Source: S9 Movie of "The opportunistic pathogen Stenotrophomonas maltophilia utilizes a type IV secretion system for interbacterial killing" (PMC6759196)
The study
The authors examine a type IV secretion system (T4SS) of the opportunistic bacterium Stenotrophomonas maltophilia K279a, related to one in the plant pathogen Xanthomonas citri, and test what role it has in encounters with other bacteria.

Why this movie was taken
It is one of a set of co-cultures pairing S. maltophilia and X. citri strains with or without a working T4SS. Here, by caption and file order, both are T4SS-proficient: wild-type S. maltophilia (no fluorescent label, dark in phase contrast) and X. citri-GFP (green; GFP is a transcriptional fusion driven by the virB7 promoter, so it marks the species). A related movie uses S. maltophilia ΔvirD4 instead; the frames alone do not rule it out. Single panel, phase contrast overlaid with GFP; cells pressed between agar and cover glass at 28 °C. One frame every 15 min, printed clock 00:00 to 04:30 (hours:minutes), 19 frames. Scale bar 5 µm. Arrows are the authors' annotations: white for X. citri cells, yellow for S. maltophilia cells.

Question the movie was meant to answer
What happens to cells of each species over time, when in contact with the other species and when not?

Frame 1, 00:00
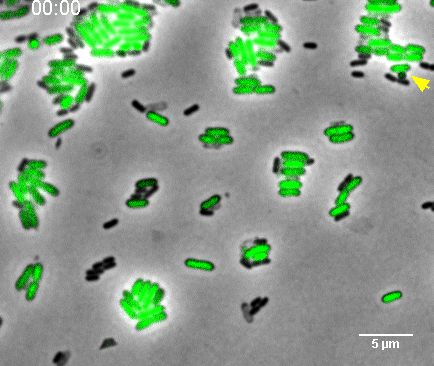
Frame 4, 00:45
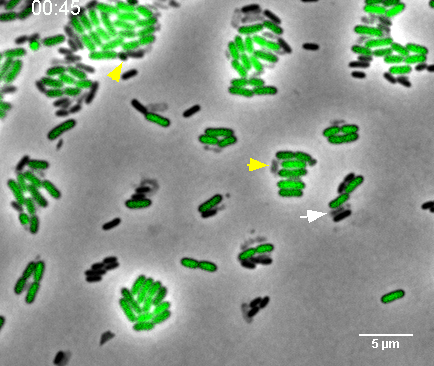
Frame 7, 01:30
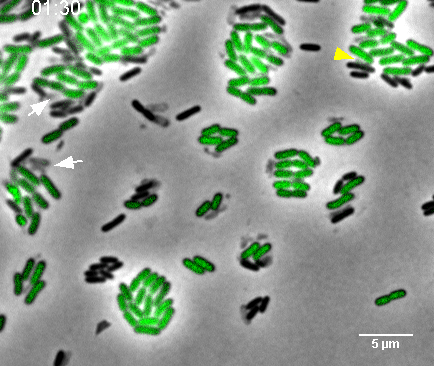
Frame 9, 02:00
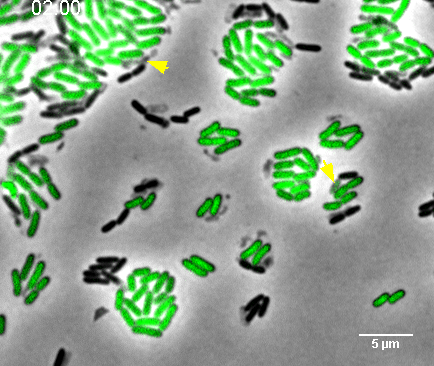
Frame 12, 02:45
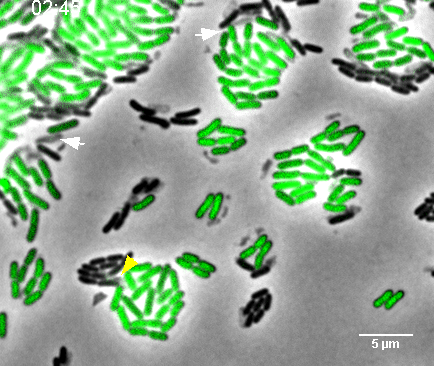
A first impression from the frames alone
S. maltophilia dies beside X. citri cells that are already losing their shape: can a doomed cell still attack?. Seen: in the small cluster an X. citri shortens and rounds by 00:15, the touching S. maltophilia lyses by 00:30, and the X. citri is a ghost by 00:45. At the wedge an X. citri is a GFP-filled sphere by 03:45, and the adjacent S. maltophilia fades by 04:00 while the sphere persists. Inference: a cell with a failing wall may still deliver effectors, or toxin delivered before rounding acts after a delay. Either would turn a duel into mutual death. Other X. citri also lie near both victims, so the attacker is not identified.

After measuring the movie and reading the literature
Duelling bacteria: dying attacker not shown to kill
In two places a Stenotrophomonas cell bursts within 30 minutes of a neighbouring Xanthomonas cell losing its rod shape, but other Xanthomonas lie close enough to be the killer and six other Stenotrophomonas beside rounded or rounding Xanthomonas survive, so this fits the mutual killing the paper already reports.

Untested first: nothing in this movie shows a S. maltophilia meeting an already rounded X. citri as its only contact. That is the test the idea needs, and there are 0 cases among the 2 victims.

Both episodes are real. In the small cluster an X. citri shortens and rounds by 00:15, the S. maltophilia beside it is a ghost by 00:30, and the X. citri is a ghost by 00:45. At the wedge an X. citri brightens at 03:30 and is a dense, GFP-filled sphere by 03:45; the S. maltophilia alongside is a ghost at 04:00, and the sphere lasts to 04:15. Drift, repeated frames and saturation do not explain them.

That a doomed cell is still attacking does not follow. In 2 of 2 episodes another X. citri is at hand: in the cluster an intact one is nearer (3.6 against 5.7 px); at the wedge one lies at the victim's inner end, judged by eye. In 2 of 2, victim and rounding cell were adjacent beforehand as rods, so toxin could have passed then. Of 17 marked S. maltophilia deaths viewed (18 in all), 17 have a rod-shaped X. citri nearby and 2 also have a rounding one. In S8, S. maltophilia lyse beside X. citri that stay rods. Of 8 S. maltophilia identified beside rounded or rounding X. citri, 6 do not die within 30 min.

The same count also cuts the other way. Two of 8 in 30 min exceeds the roughly 4% expected from the paper's 35% in 300 min (hand estimate; chance about 4%). But the episodes were chosen for their deaths, the 8 are not a full census, and neighbours are not independent. S6 shows S. maltophilia living beside a sphere of disarmed X. citri, which speaks against leakage but not against an armed rounded cell.

The best account is mutual killing sampled every 15 min. The paper reports it, and Fig 2E prints this very cluster with arrows in the order described; I found no comment on order of death in the passages read. Killing by a cell without a sound wall is known for a T6SS in V. cholerae spheroplasts. X. citri that become spherical by self-poisoning are dye-permeable at that moment, so a sphere may lack the energy a T4SS needs (inference). What remains new is only the possibility for a T4SS, which I put at about 6%. Isolated pairs, a permeability dye, faster imaging and first contact after rounding would decide it.

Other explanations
(a) Same X. citri delivers toxin while still a rod and the effect is delayed: ~35% for at least one event; a sub-case of the ordinary duel. For: earlier contact in 2 of 2. Against: donor not identified.
(b) The rounded cell itself delivers the lethal dose: ~7%. For: order of events in 2 of 2, 2 of 8 deaths in 30 min above the rough average, GFP retained in the wedge sphere, T6SS spheroplasts that kill (PMC5511345). Against: 6 of 8 survive 30 min; other X. citri at hand in 2 of 2; no first contact after rounding.
(c) Lysate from the failing X. citri: ~5%. Against: survivors beside lysing X. citri here and in S6. At the wedge the sphere still holds GFP when the victim lyses, but a dying diagonal X. citri is nearby.
(d) Imaging artefact: ~2%. Against: lasting phase change, little drift.
S6 bears only on (c): its X. citri lack the T4SS, so it says nothing about whether an armed rounded cell can kill.

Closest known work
Nearest opened: PMC5511345. Ampicillin-made Vibrio cholerae spheroplasts still fire their T6SS and permeabilise E. coli (5.95 versus 13.15 PI-positive cells per field for rods; none with T6SS-negative spheroplasts). Same idea, an attacker without a crosslinked wall; differs in being T6SS, drug-induced and with intact membranes. Left as new: only the untested possibility that a T4SS does this in a cell wounded by a rival.
PMC6759196 (source, opened at passages): same cells, mutual killing; order of death not discussed in passages read.
PMC10933484 (opened at passages): X. citri lacking XAC2610 turn from rod to sphere as they become propidium-iodide permeable; self-poisoning, not attack.
PMC7286519 (opened at passages): X. citri T4SS constitutive, lysis on contact.
PMC7589516 (abstract opening only): T6SS tit-for-tat model. PMC4096383 (abstract opening only): lethal counterattack by P. aeruginosa after Agrobacterium injection; T6SS.

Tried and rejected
Strict detection of rounded GFP bodies missed known spheres; relaxed until it found them, though it still misses the less bright cluster cell. Fixed-box darkness is confounded by movement and regrowth: the cluster victim's box falls back to 37 by frame 7, and the box of one scored survivor at (66,101), upper left, rises to 95 at frame 10; images were used for survival there, so long-term survival of that cell is less certain than its 30-min survival. Several S8 crops missed their target because arrow tips were guessed and some events carry two arrows, so no S8 death count is given. No complete census of rounded bodies and no measured contact test. Searches for a T4SS used by a dying cell found nothing direct, within abstracts of open papers only.

